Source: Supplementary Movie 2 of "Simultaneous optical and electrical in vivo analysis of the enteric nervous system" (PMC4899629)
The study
The authors build an abdominal window with a transparent graphene electrode sensor, implant it in living mice so that the small intestine is held against it by a 3D-printed insert, and use it to image and electrically record the enteric nervous system under chemical or light stimulation.

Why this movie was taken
It is an optical recording of the myenteric plexus of an anaesthetised Pirt-GCaMP3 mouse, made by inverted multiphoton microscopy, with serotonin as the stimulus (in the methods, 50 µl of 10 µM injected intraperitoneally). GCaMP3 (green) is a calcium indicator, brighter when calcium rises. Blue is not explained for this movie; in another image of the paper it is collagen tissue. The gut can move during imaging. Single panel; scale bar 50 µm. Frame interval, total duration and the moment of serotonin delivery are not stated, and no clock is visible in the frames supplied.

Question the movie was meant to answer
Does GCaMP3 fluorescence in the imaged nerves change over a recording with serotonin stimulation, and if so where and with what time course?

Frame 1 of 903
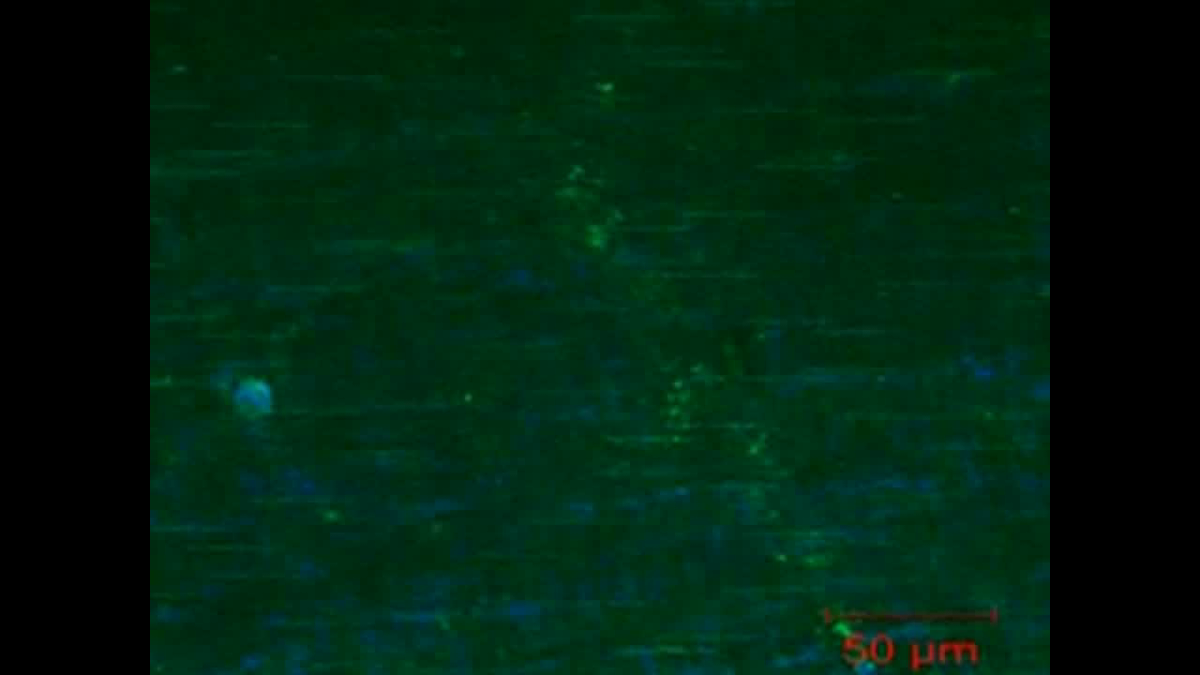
The myenteric plexus, a network of ganglia and connecting nerve strands between the gut's two muscle layers, senses stretch and chemical signals and coordinates contraction. In Pirt-GCaMP3 mice, the calcium indicator sits in Pirt-expressing neurons. Pirt is best known from primary sensory neurons, so some labelled fibres here could be extrinsic afferents rather than intrinsic neurons. Spikes open voltage-gated calcium channels, and the calcium that enters brightens GCaMP3. Serotonin, released in the gut largely by enterochromaffin cells, is known to excite enteric neurons and afferents, quickly through 5-HT3 channels and more slowly through G-protein-coupled receptors. The experiment tests whether serotonin delivered from outside raises calcium in these nerves; it could also alter motility and shift the tissue.

At this point most of the labelled plexus is dim, consistent with low resting calcium, although GCaMP3's low baseline fluorescence or imperfect focus would look similar. Small puncta in the GCaMP3 channel form a broken, oblique trail of clusters through the middle of the field, and no cell body is clearly outlined within it. Myenteric neurons of unlabelled mouse gut carry bright autofluorescent granules in their cell bodies (PMC9948619), so these clusters may mark neurons without reporting their calcium; varicosities along a nerve strand are the alternative. A rounded body about 10 µm across, off to one side, gives signal in both channels, so it may be autofluorescent rather than an active neuron. One frame cannot show whether any structure is firing, or whether serotonin has arrived.

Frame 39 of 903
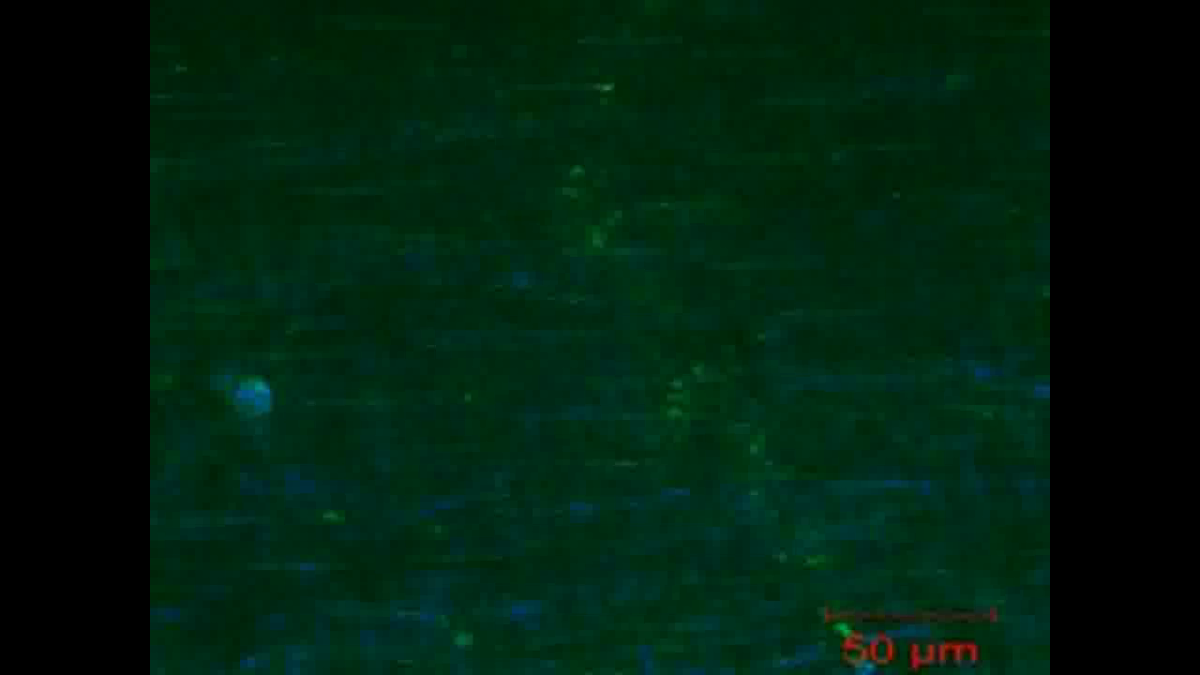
The labelled nerves stay at baseline over these 39 frames, with no sign of a calcium response. The GCaMP3-bright puncta along the oblique trail keep their positions and grouping, and none brightens in a sustained way. They look slightly fainter and less sharply resolved after the first frames, but the background loses detail at the same time, so this is more likely image quality than falling calcium.

Puncta that persist this steadily are probably fixed parts of the tissue, such as varicosities with steady indicator signal or autofluorescent granules, rather than sites caught mid-spike. The rounded body seen in both channels is also unchanged, which fits the earlier suspicion that it is not an active neuron.

The gut wall is nearly still, so any contractions are too weak to shift this plane. Either serotonin has not yet reached these nerves, or it has not raised their calcium detectably; this stretch can serve as a reference for later change.

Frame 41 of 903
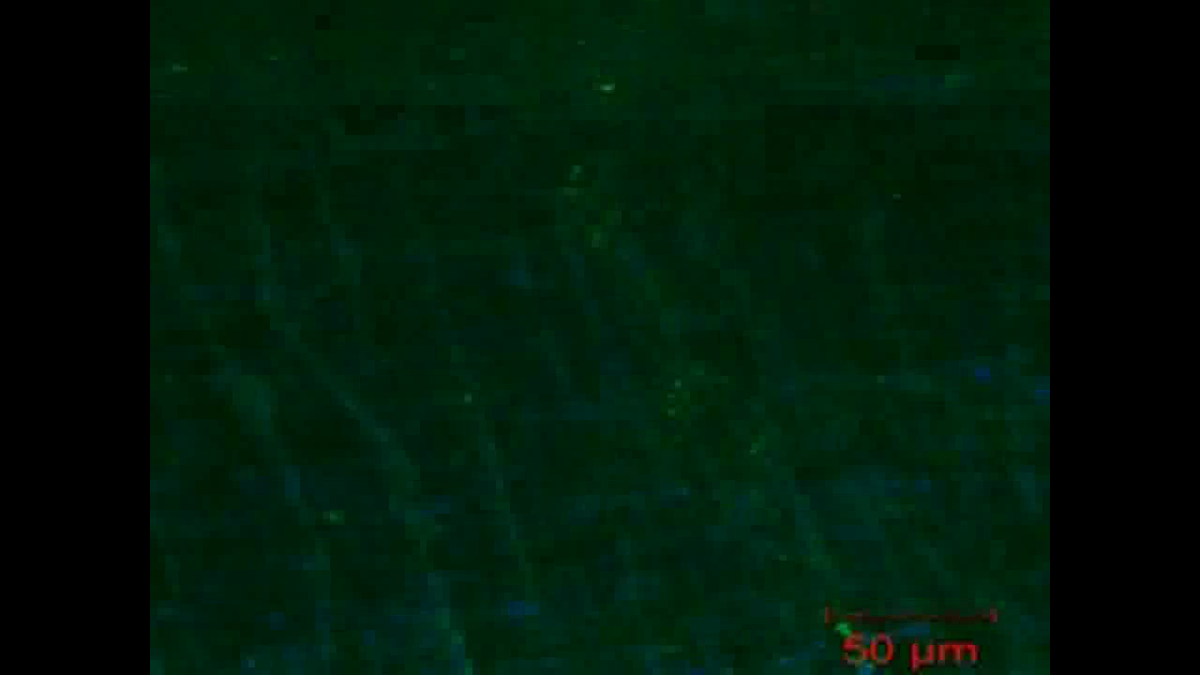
The gut wall has probably moved relative to the focal plane, bringing a different layer of tissue into view. Within a frame or two the rounded body fades out and several long, roughly parallel strands appear faintly, running obliquely across much of the field. One edge of the first changed frame still shows the old plane, so the jump probably happened while a scan was being drawn; a simple cut in the recording would not split an image this way. A calcium rise in the nerves would not remove that body, and the strands carry signal in both channels, so their appearance is not evidence of a serotonin response. They could be nerve bundles, collagen-rich connective tissue or the edges of muscle bundles.

A contraction, a breath or deliberate refocusing could each cause such a shift, and nothing here ties it to serotonin. The puncta stay in place but dim along with the background while their surroundings change, as bright granules would if they remain partly visible over some depth. The landmarks do not slide sideways, so the movement is mainly in depth. The earlier baseline therefore cannot be compared directly with these strands.

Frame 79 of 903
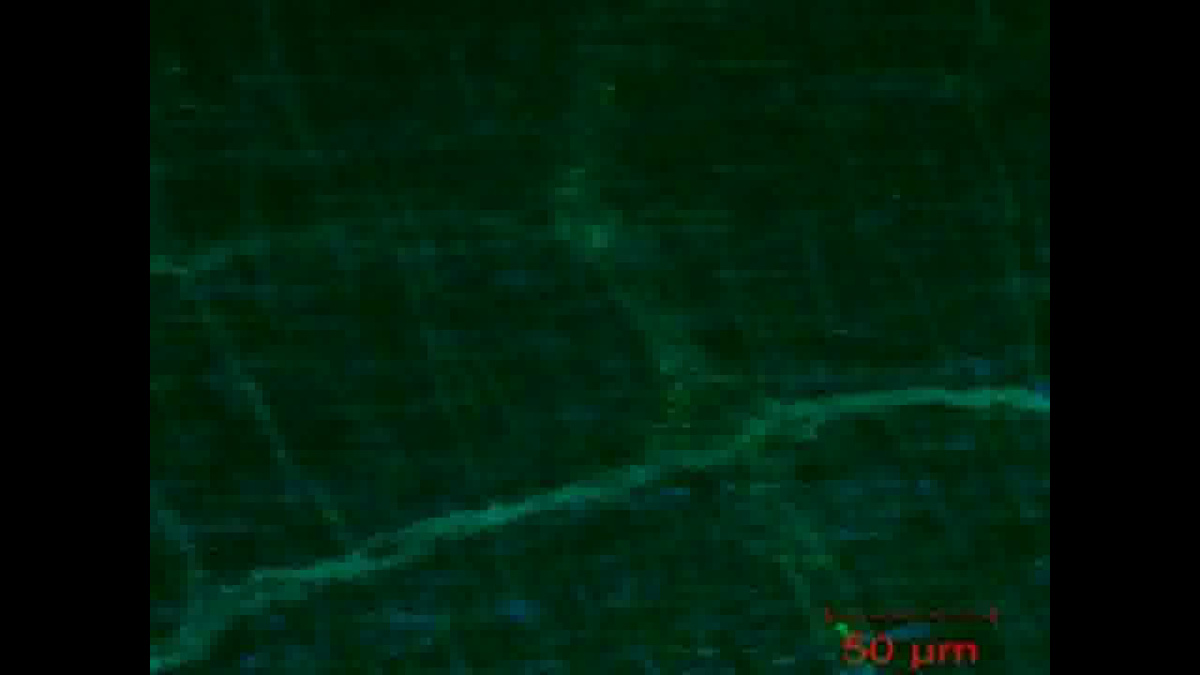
A thick, branching strand, probably a nerve bundle of the plexus, comes into view as the focal plane appears to pass from one layer of the gut wall to another. The thin oblique strands are sharpest early and then fade, while the thick strand emerges first and faintly beyond its junction with the punctate trail, strengthens mostly in the last third of the interval and grows sharper along its length. It is about 5 µm wide, splits into finer strands and crosses the direction of the thin ones, as a bundle linking parts of the plexus might. An arched strand and a swelling along the trail begin to show only at the end, after the bundle.

A calcium rise could add to its brightness, but would not by itself explain one set of strands replacing another, and the strand is visible in both channels. Tissue movement or refocusing is likelier, so this is not yet evidence of a serotonin response.

A diffuse band now runs through the punctate trail to meet the thick strand, which supports reading that trail as part of the plexus; its rounded swelling could be a cell body or a branch point.

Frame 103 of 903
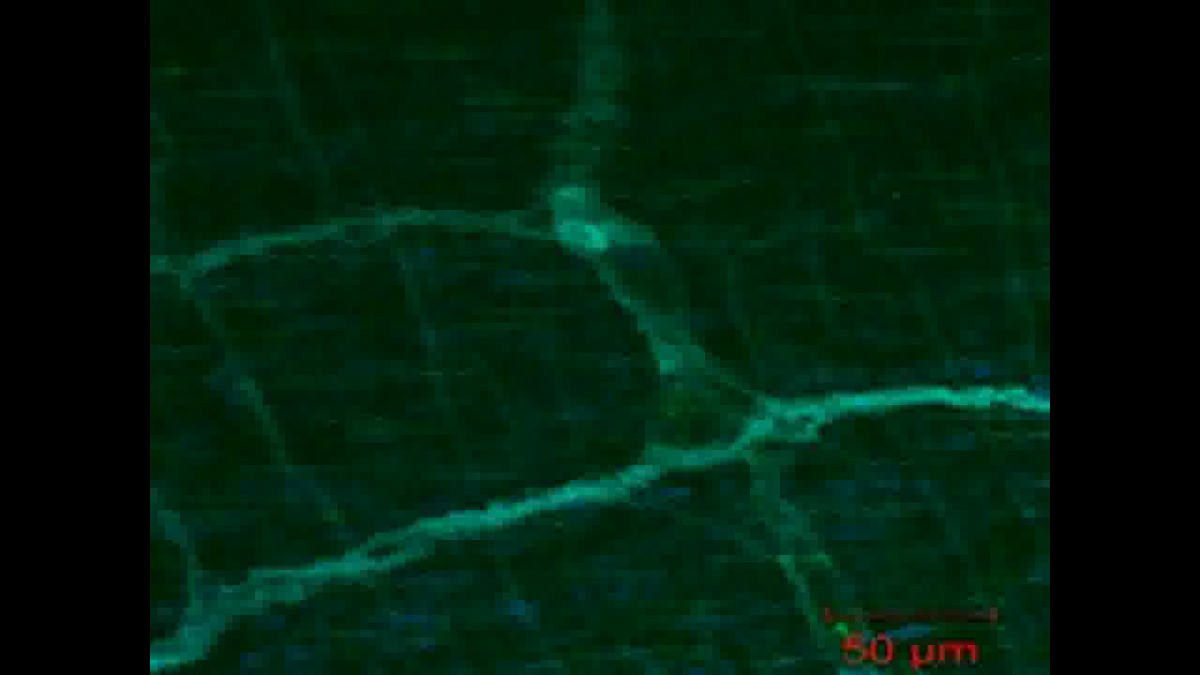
The myenteric network emerges as one connected mesh, and this is the first interval in which a calcium rise is a serious possibility. All its parts brighten in place, fastest over roughly the first half of the interval and then more slowly, but not in step: the end of the thick bundle away from the junction leads, the rest of the bundle follows, and the arched strand, the ganglion swelling and the strand above it come later. A widespread rise that then slows would fit neurons and axons excited by serotonin, and a spread of activity could give an order.

Focus still competes. A slightly tilted plexus entering the imaged plane would also light up part by part, and fine detail sharpens along with brightness: a thin connecting fibre and a small loop at the junction become resolved. The thin oblique fibres persist with much less change. Signal in the second channel rises in a nearly fixed proportion to the GCaMP3 channel, as one fluorophore spilling into both would, so it neither supports nor excludes calcium.

The punctate trail now reads much more convincingly as part of the plexus. Its brightest swelling, about 15 µm across where strands meet, is probably one or more cell bodies in a small ganglion.

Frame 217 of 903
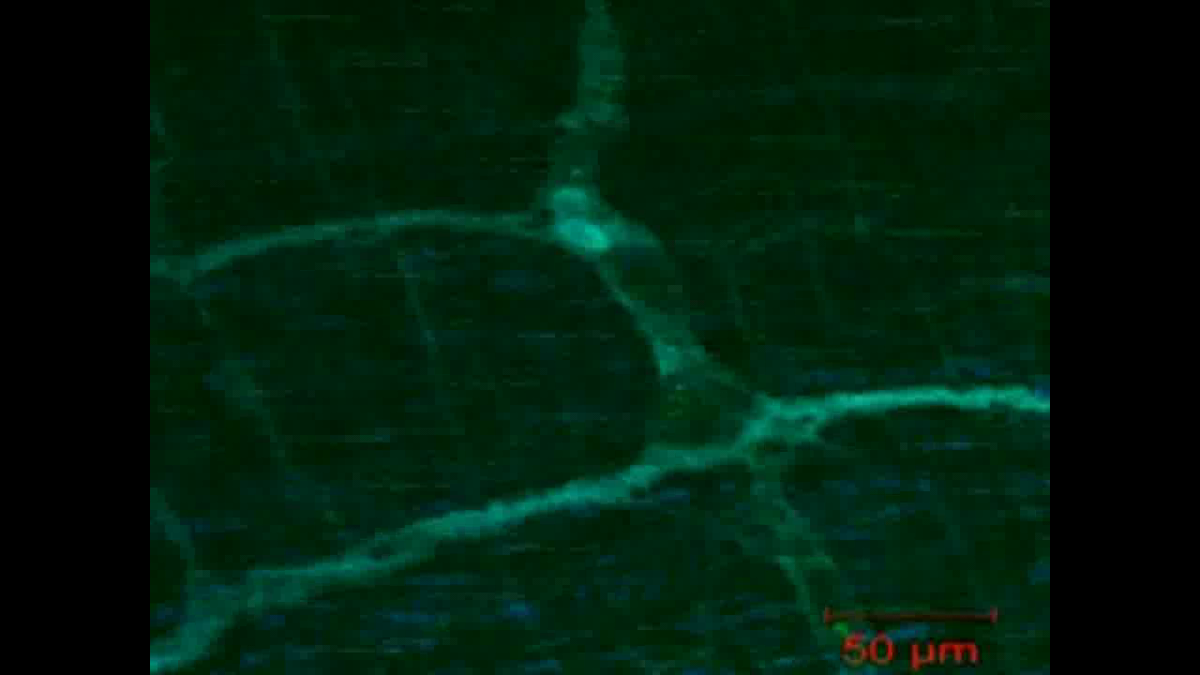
The myenteric mesh passes its brightest point and the parts begin to diverge, with no spike or travelling wave. The thick bundle peaks early in the interval and then slips, by about a fifth at its end away from the junction and about an eighth elsewhere, while the ganglion swelling and the strand above it peak later and stay close to maximum. If the earlier rise was calcium, the nerves would need continued firing or sustained calcium entry to stay this bright. Steady indicator signal from a mesh now in focus explains it more simply.

The thin oblique fibres fade slightly, while the strand above the ganglion becomes somewhat more distinct. The bundle, which emerged first, is also the first to weaken and looks slightly broader, so the focal plane is probably moving on through a tilted plexus from the bundle's depth toward the ganglion's. This weakens the earlier case for a calcium response.

The ganglion swelling now resolves more clearly into two lobes, probably adjacent cell bodies, with the oval lower one steadily brighter. That could reflect higher resting calcium, more indicator or better focus. Fine granules in the dim area beside the bundle junction may be autofluorescent lipofuscin in a weakly labelled neuron.

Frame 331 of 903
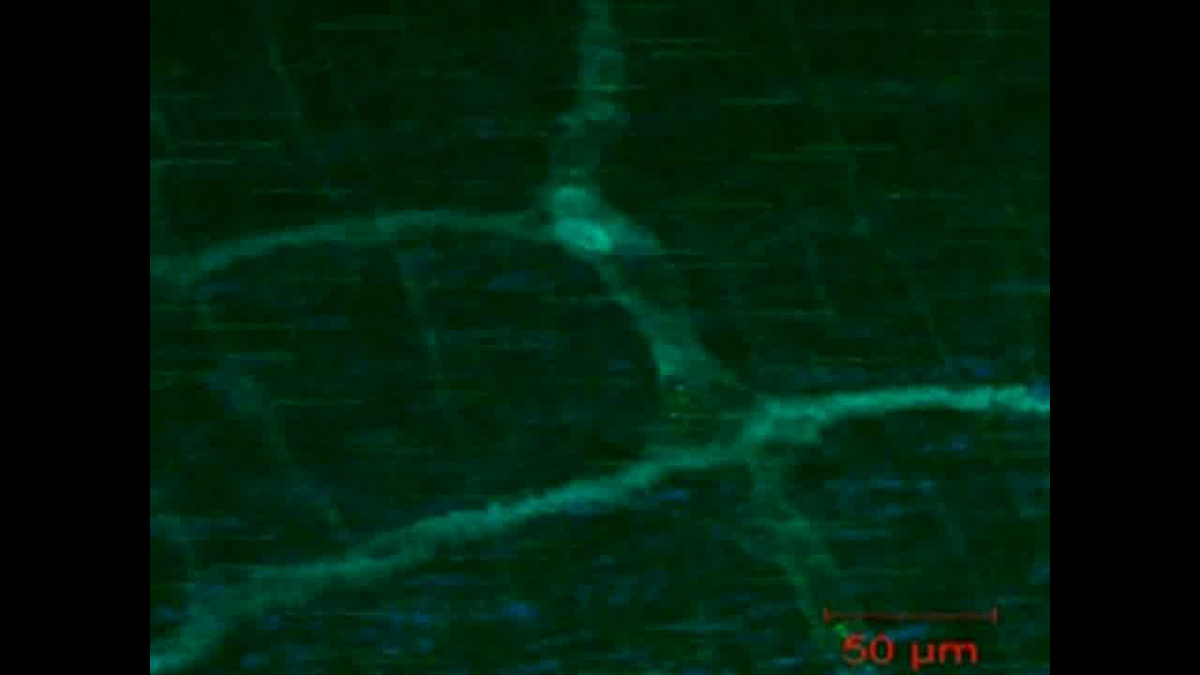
The myenteric nerves show no new calcium response; if anything, the network dims slightly and gradually. The thick bundle, the arched strand and the branch beyond the junction lose a little brightness and edge detail, with no travelling wave. The ganglion's upper lobe brightens by about a tenth for a single scan late in the interval; the lower lobe does not join it, and so brief and small a flicker is within what scan jitter could produce. Calcium slowly returning toward rest could dim the network, as could bleaching of the indicator. Focal drift fits better, because several thin oblique fibres hold or become slightly clearer while the bundle softens. These fibres run along different courses from the parallel strands seen at frame 41, so the plane is not returning to that layer; it probably continues slowly through the plexus.

The lower lobe of the ganglion swelling now shows a brighter rim around a somewhat darker interior. GCaMP3 is usually sparse in nuclei, so this supports a cell body, probably a neuron, cut through its nucleus. A faint rounded outline in the strand above may be another cell. The ganglion stays brightest without a lasting rise, so its signal alone does not show that serotonin excited it.

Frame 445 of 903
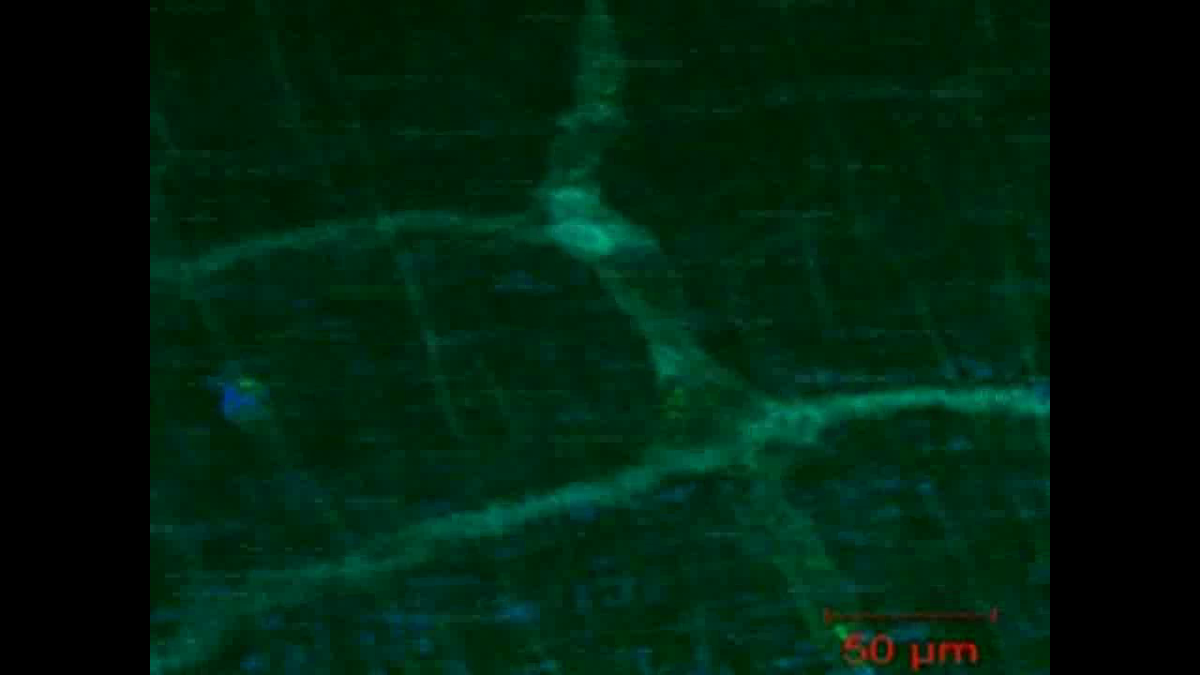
The myenteric nerves still show no calcium response, and the plane is probably drifting toward the layer of thin fibres. The thick bundle dims and softens further, most clearly at its end away from the junction, while the thin oblique fibre below the arched strand can be followed farther and a fainter parallel one appears beside it. Falling calcium or bleaching might dim the bundle, but would not reveal these fibres.

The clearest newcomer is a compact body about 12 µm across, away from the ganglion, which strengthens in place from a diffuse patch, fastest in the first half of the interval. Its signal is mainly in the second channel, with a small cap in the GCaMP3 channel, so it is not a calcium-driven neuron. It could be collagen or an autofluorescent cell such as a macrophage, perhaps the rounded body lost earlier.

The ganglion's lower lobe keeps its bright rim and dimmer centre, supporting a cell body, without a clear rise that would indicate excitation by serotonin.

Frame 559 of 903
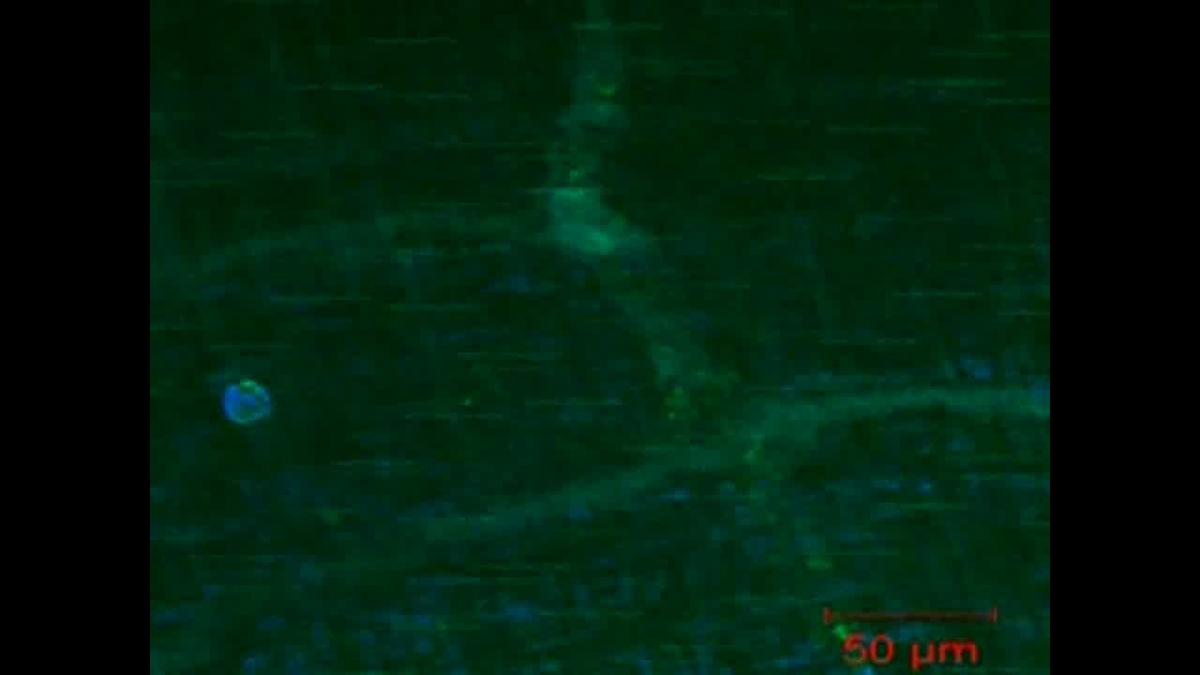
The myenteric nerves fade further, probably because the focal plane is leaving the plexus. The thick bundle, already weakest at its end away from the junction, dims steadily along its length and broadens a little; the arched strand and the ganglion hold longer and dim mostly in the last two-thirds of the interval. The ganglion stays brightest, but its lower lobe loses the rim that marked a cell body. Falling calcium could dim the nerves, but would not broaden the bundle or sharpen the rounded body, which gains a crisp outline about 14 µm across with a rim in the GCaMP3 channel. That outline favours a cell, perhaps an autofluorescent macrophage, over collagen.

The thin oblique fibres also fade, so the plane is not moving toward their layer, as I suggested last time; it has probably passed beyond them. Granules near the junction persist or become clearer as the nerves dim, as expected of autofluorescent lipofuscin rather than calcium signal. With the rounded body back, the view resembles the opening frames, so the early puncta were probably real granules along the plexus. No serotonin response is evident.

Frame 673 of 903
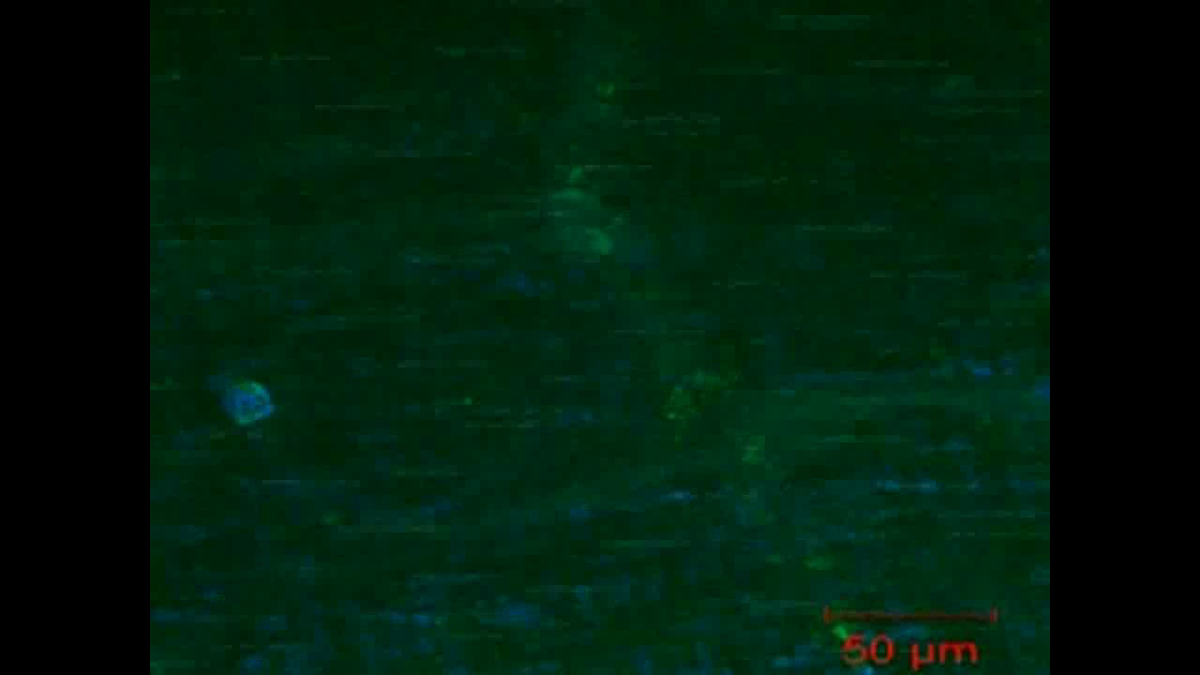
The myenteric nerves lose nearly all their remaining signal, in a slow network-wide decline with no late spike or wave. The arched strand and the far end of the thick bundle go first, the rest of the bundle spreads into a faint haze, and the ganglion lasts longest, shrinking to a few patches around its lower lobe. The thick bundle roughly half again as wide as when the mesh was brightest points to defocus, since falling calcium would dim a nerve without widening it.

The parts have also gone in nearly the order they came: the bundle's far end rose and faded earliest, the ganglion and the strand above it latest. A tilted plexus crossing the imaged plane in one direction predicts that order. A calcium response followed by recovery could match it only if the parts that responded first also recovered first.

Granules near the junction stay in place and become more distinct, in an irregular cluster about 20 µm across, probably lipofuscin in or beside a ganglion cell. The rounded body also persists, so lost excitation light or general bleaching does not explain the fade well. The granules may lie a few micrometres from the nerve strands in depth. Some fall in calcium beneath the focal change is not excluded.

